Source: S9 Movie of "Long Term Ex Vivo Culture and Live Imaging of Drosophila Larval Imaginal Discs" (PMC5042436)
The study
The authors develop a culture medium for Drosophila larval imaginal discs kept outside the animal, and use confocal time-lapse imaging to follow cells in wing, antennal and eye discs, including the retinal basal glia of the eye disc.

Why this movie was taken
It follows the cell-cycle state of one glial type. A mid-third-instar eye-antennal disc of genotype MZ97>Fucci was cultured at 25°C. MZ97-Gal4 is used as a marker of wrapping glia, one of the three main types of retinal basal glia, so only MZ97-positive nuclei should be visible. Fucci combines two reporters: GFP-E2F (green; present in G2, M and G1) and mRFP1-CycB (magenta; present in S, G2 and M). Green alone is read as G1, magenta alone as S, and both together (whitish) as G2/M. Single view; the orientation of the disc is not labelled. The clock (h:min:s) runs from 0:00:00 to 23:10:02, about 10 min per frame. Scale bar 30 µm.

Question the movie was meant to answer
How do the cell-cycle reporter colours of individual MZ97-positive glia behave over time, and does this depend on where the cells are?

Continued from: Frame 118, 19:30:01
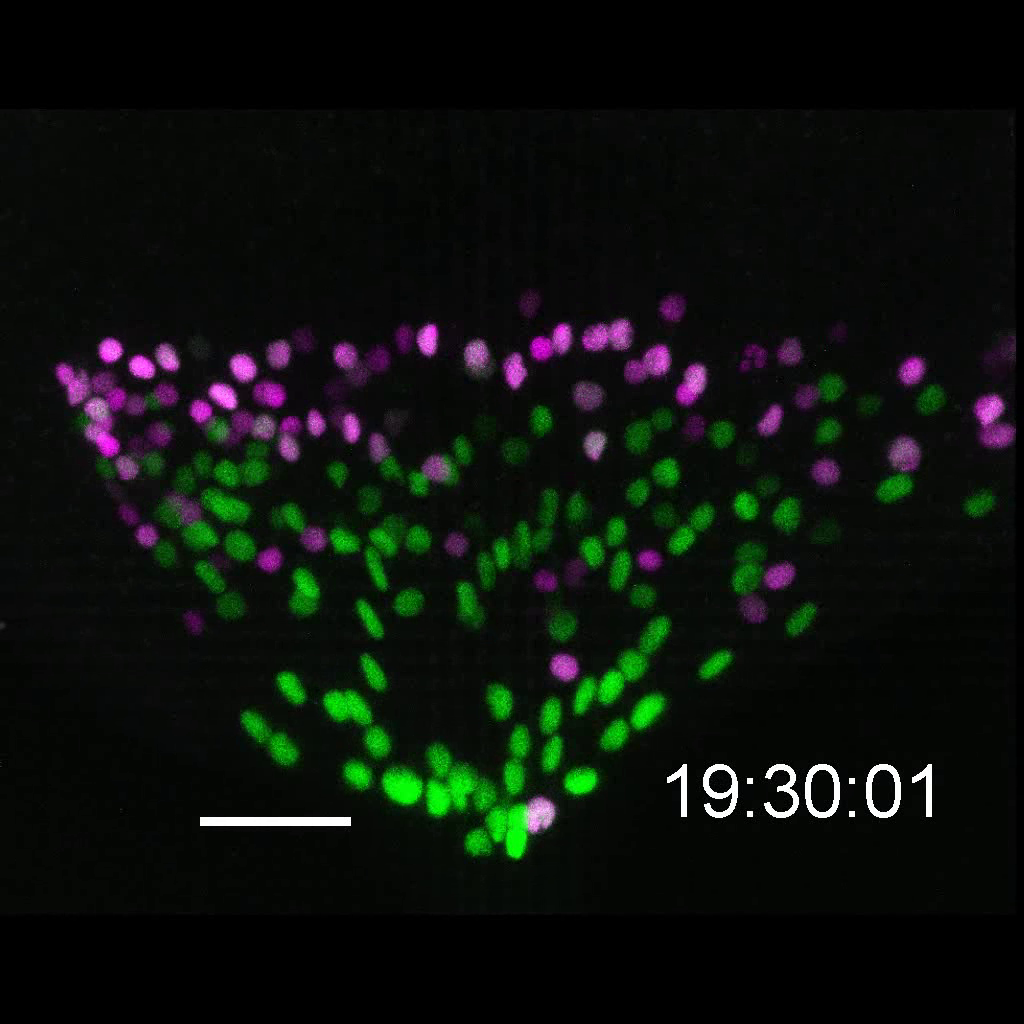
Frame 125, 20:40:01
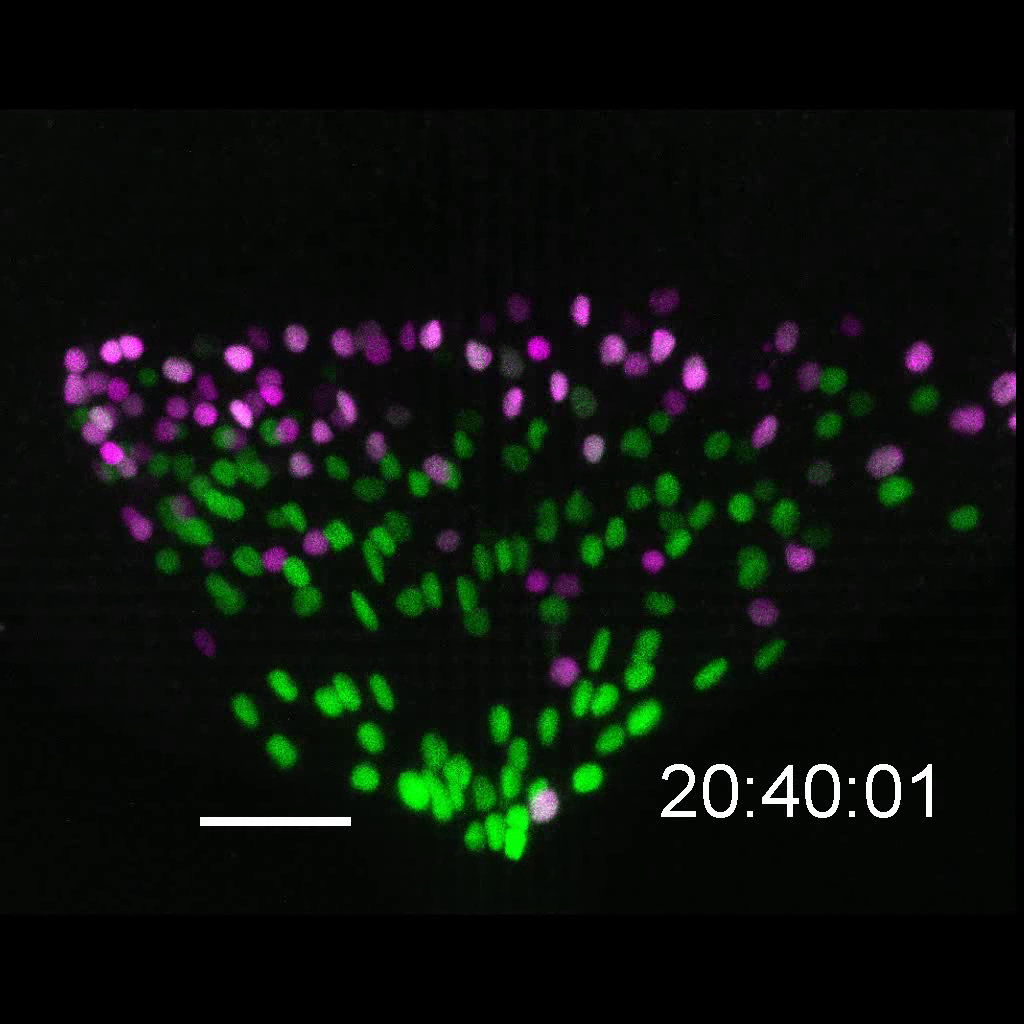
Wrapping glia continue to leave the CycB-positive state near the front, probably by entering G1. In the middle, a double-positive (G2/M) nucleus gradually loses CycB until E2F predominates by 20:40, while scarcely moving; its double-positive neighbour keeps both reporters. Toward one lateral end, another nucleus dims as its CycB signal fades late in the interval. Neither resolves into sisters.

The fragmented CycB-positive nucleus noted earlier never re-forms and is reduced to two small, separated dots. Fragments lasting over an hour make cell death more likely than mitosis, though no death marker is present.

CycB-positive cells still move both ways: one drops about 9 µm behind the front, mostly by 19:40, while another advances roughly 6 µm near the end.

Among G1-like cells, one slender flank nucleus travels about 16 µm stalkward, mostly after 20:20, whereas an outer one covers about 9 µm more steadily. The stalk CycB-positive cell remains undivided.

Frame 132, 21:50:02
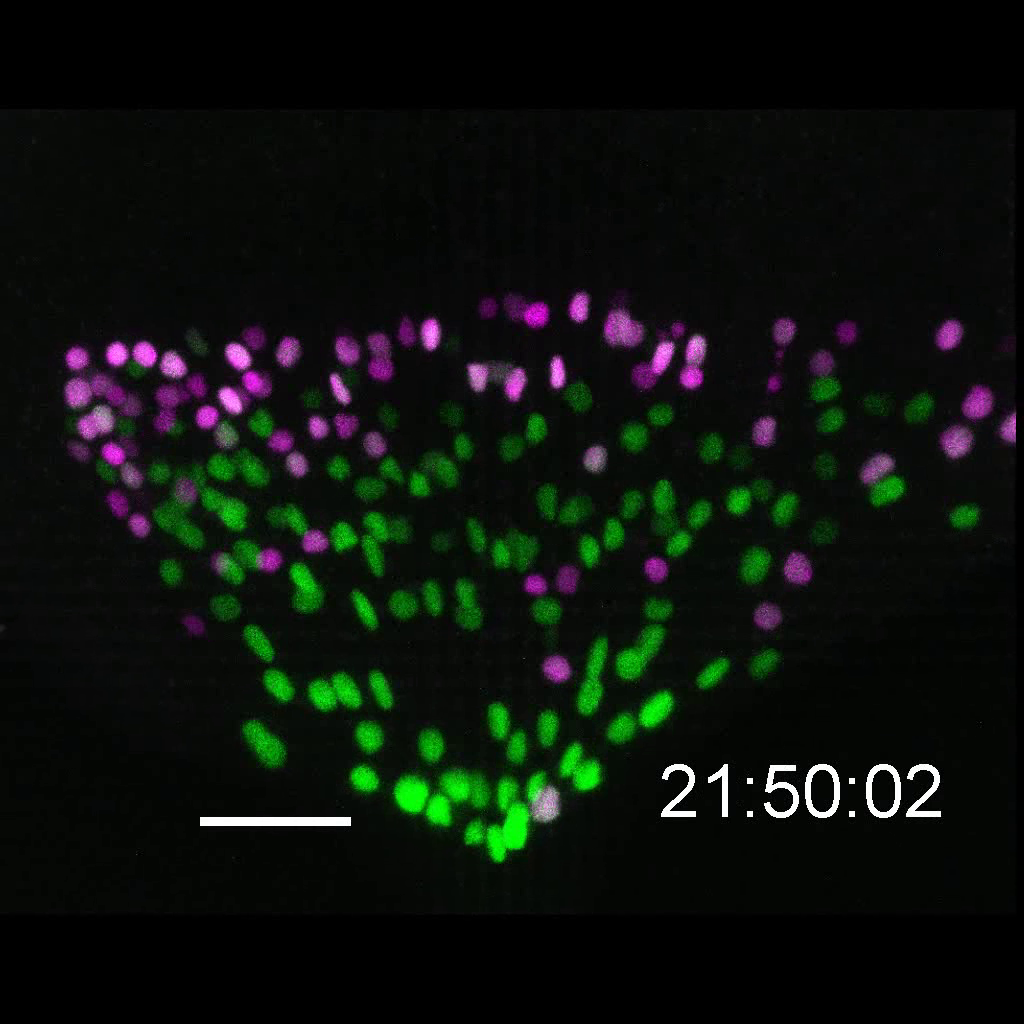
Wrapping glia are leaving the CycB-positive state across a wide zone, including deep in the disc, probably by entering G1. A dim CycB-positive midfield nucleus becomes weakly E2F-positive between about 20:50 and 21:20 almost in place, so CycB persistence in deeper cells is not permanent. Nearer the front, a mixed nucleus touching an E2F-only cell fades to E2F-only by about 21:40; the loss is gradual and in place, so separation of overlapping nuclei does not explain it. Neither yields visible sisters.

The front still rearranges in both directions: one CycB-positive nucleus advances about 6 µm, mostly after 21:20, while a double-positive (G2/M) neighbour drops back about 4 µm.

The fragmented CycB-positive nucleus remains as small dots more than two hours on, strengthening the case for cell death.

On one flank, a slender E2F-only nucleus probably leaves an overlapping partner and moves about 11 µm stalkward, while two G1-like cells ahead come into contact. The stalk CycB-positive cell remains undivided.

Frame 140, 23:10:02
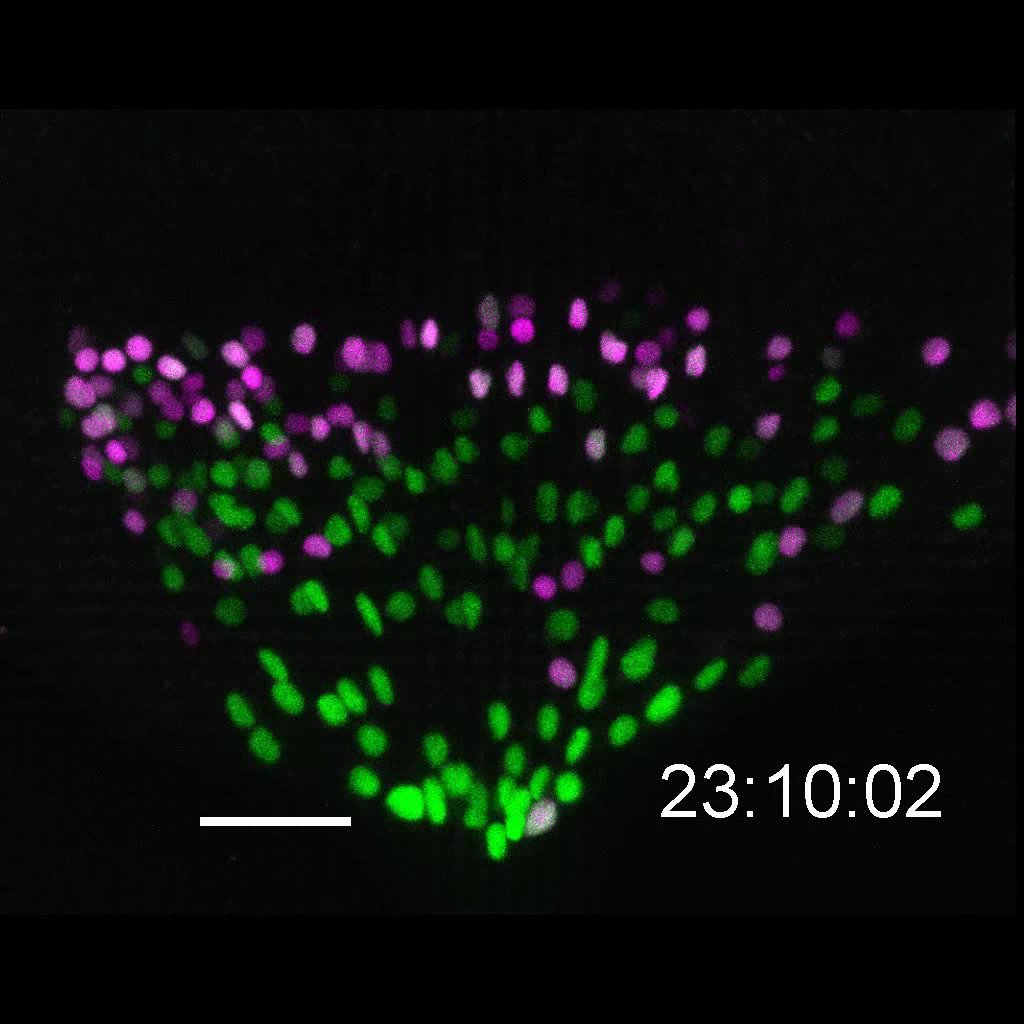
Wrapping glia end the movie still graded by position: CycB-positive cells concentrate at the front and lateral ends, while E2F-only cells, consistent with a G1-like state, dominate behind and at the presumed stalk. Single cells still cross these zones. A dim double-positive (G2/M) nucleus moves about 12 µm into the leading row, mostly between 22:00 and 22:20, as a CycB-positive neighbour falls back about 4 µm, arguing against tissue drift. Toward one flank, a CycB-positive nucleus leaves an E2F-only companion and moves about 9 µm inward, mainly after 22:40.

At one lateral end, a mixed nucleus probably shifts toward E2F, consistent with entering G1, though overlap could contribute. On that flank, a large E2F-only body resolves into two nuclei by 23:00; with no preceding CycB signal, separating neighbours are likelier than division.

The fragmented nucleus is still a small remnant, supporting death. The stalk cell elongates, undivided, and carries strong E2F as well as CycB within one nuclear outline, so it is G2-like rather than in S. Across the movie, glia lose CycB one nucleus at a time and none is seen to divide as it does so, which favours leaving the cycle without mitosis.

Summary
MZ97-positive wrapping glia occupy the eye disc as a graded field: CycB-positive cells (S or G2/M) lead at the front and lateral ends, while E2F-only, G1-like cells lie behind and at the presumed optic stalk. The pattern is mixed at 0:00, sharper by 3:00 and kept to 23:10. The labelled population roughly doubles by 14:40, then changes less. The middle of the front advances about 20–25 µm by 9:40 while the stalk cluster stays in place; later advance is small and two-way.

Two processes hold the pattern. Faint nuclei, mostly CycB-positive from the start, keep appearing in and ahead of the leading row, and some deeper, and brighten over one to three hours, probably as cells newly switch on MZ97. After the first hours they account for much of the front's advance. Cells near and behind the front meanwhile lose CycB and become E2F-only (for example around 1:20, 7:10, 11:00, 14:20 and 20:40), as expected when the APC/C destroys CycB. Each stays one compact nucleus. G1-like cells then move mainly stalkward, probably along axons, in bursts, pauses and reversals. One CycB-positive cell fragments at 19:30 and probably dies.

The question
The movie answers much of it. Dependence on position is clear at population level: 9:40, 14:40, 18:40 and 23:10 all show CycB at the front and lateral ends, and mostly E2F-only cells behind. Individual cells change from double-positive to E2F-only within roughly 20–60 minutes, often in place, and about forty such changes give one nucleus each. Dividing antennal-disc cells with the same reporters and frame interval show diffuse signal and then two E2F-only nuclei; no wrapping glial cell followed here does. This fits the report that MZ97-positive glia do not divide [PMC7595039]. No E2F-only cell was clearly followed back into S phase, so the change looks one-way, but a long G1 cannot be excluded. Position is not absolute: some cells lose CycB at the front, others keep it deep in the disc or at the stalk. Overlapping nuclei mimic some mixed states.

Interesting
First, CycB is lost without visible mitosis. If these cells had finished S phase, they would keep doubled DNA; this is a guess. DNA content, EdU pulses and phospho-histone H3 in MZ97 cells would test it.

Second, the cell beside the stalk cluster lights up in place from about 4:20. Its CycB rises until about 9:30; its own E2F then climbs to the end while CycB falls late, all without division. A slow passage from S to a G2-like state, or G2 delay, fits. Where it came from is unknown; lineage labelling of stalk glia would help.

Third, neighbouring G1-like glia travel in opposite directions and reverse, even near the stalk. The movement is certain; local guidance by axons or contacts is a guess. Imaging labelled axons with the glia, then cutting or misrouting axons, would test it. Lineage tracing with independent surface-glia and wrapping-glia markers would show whether the newly labelled cells come from dividing precursors.

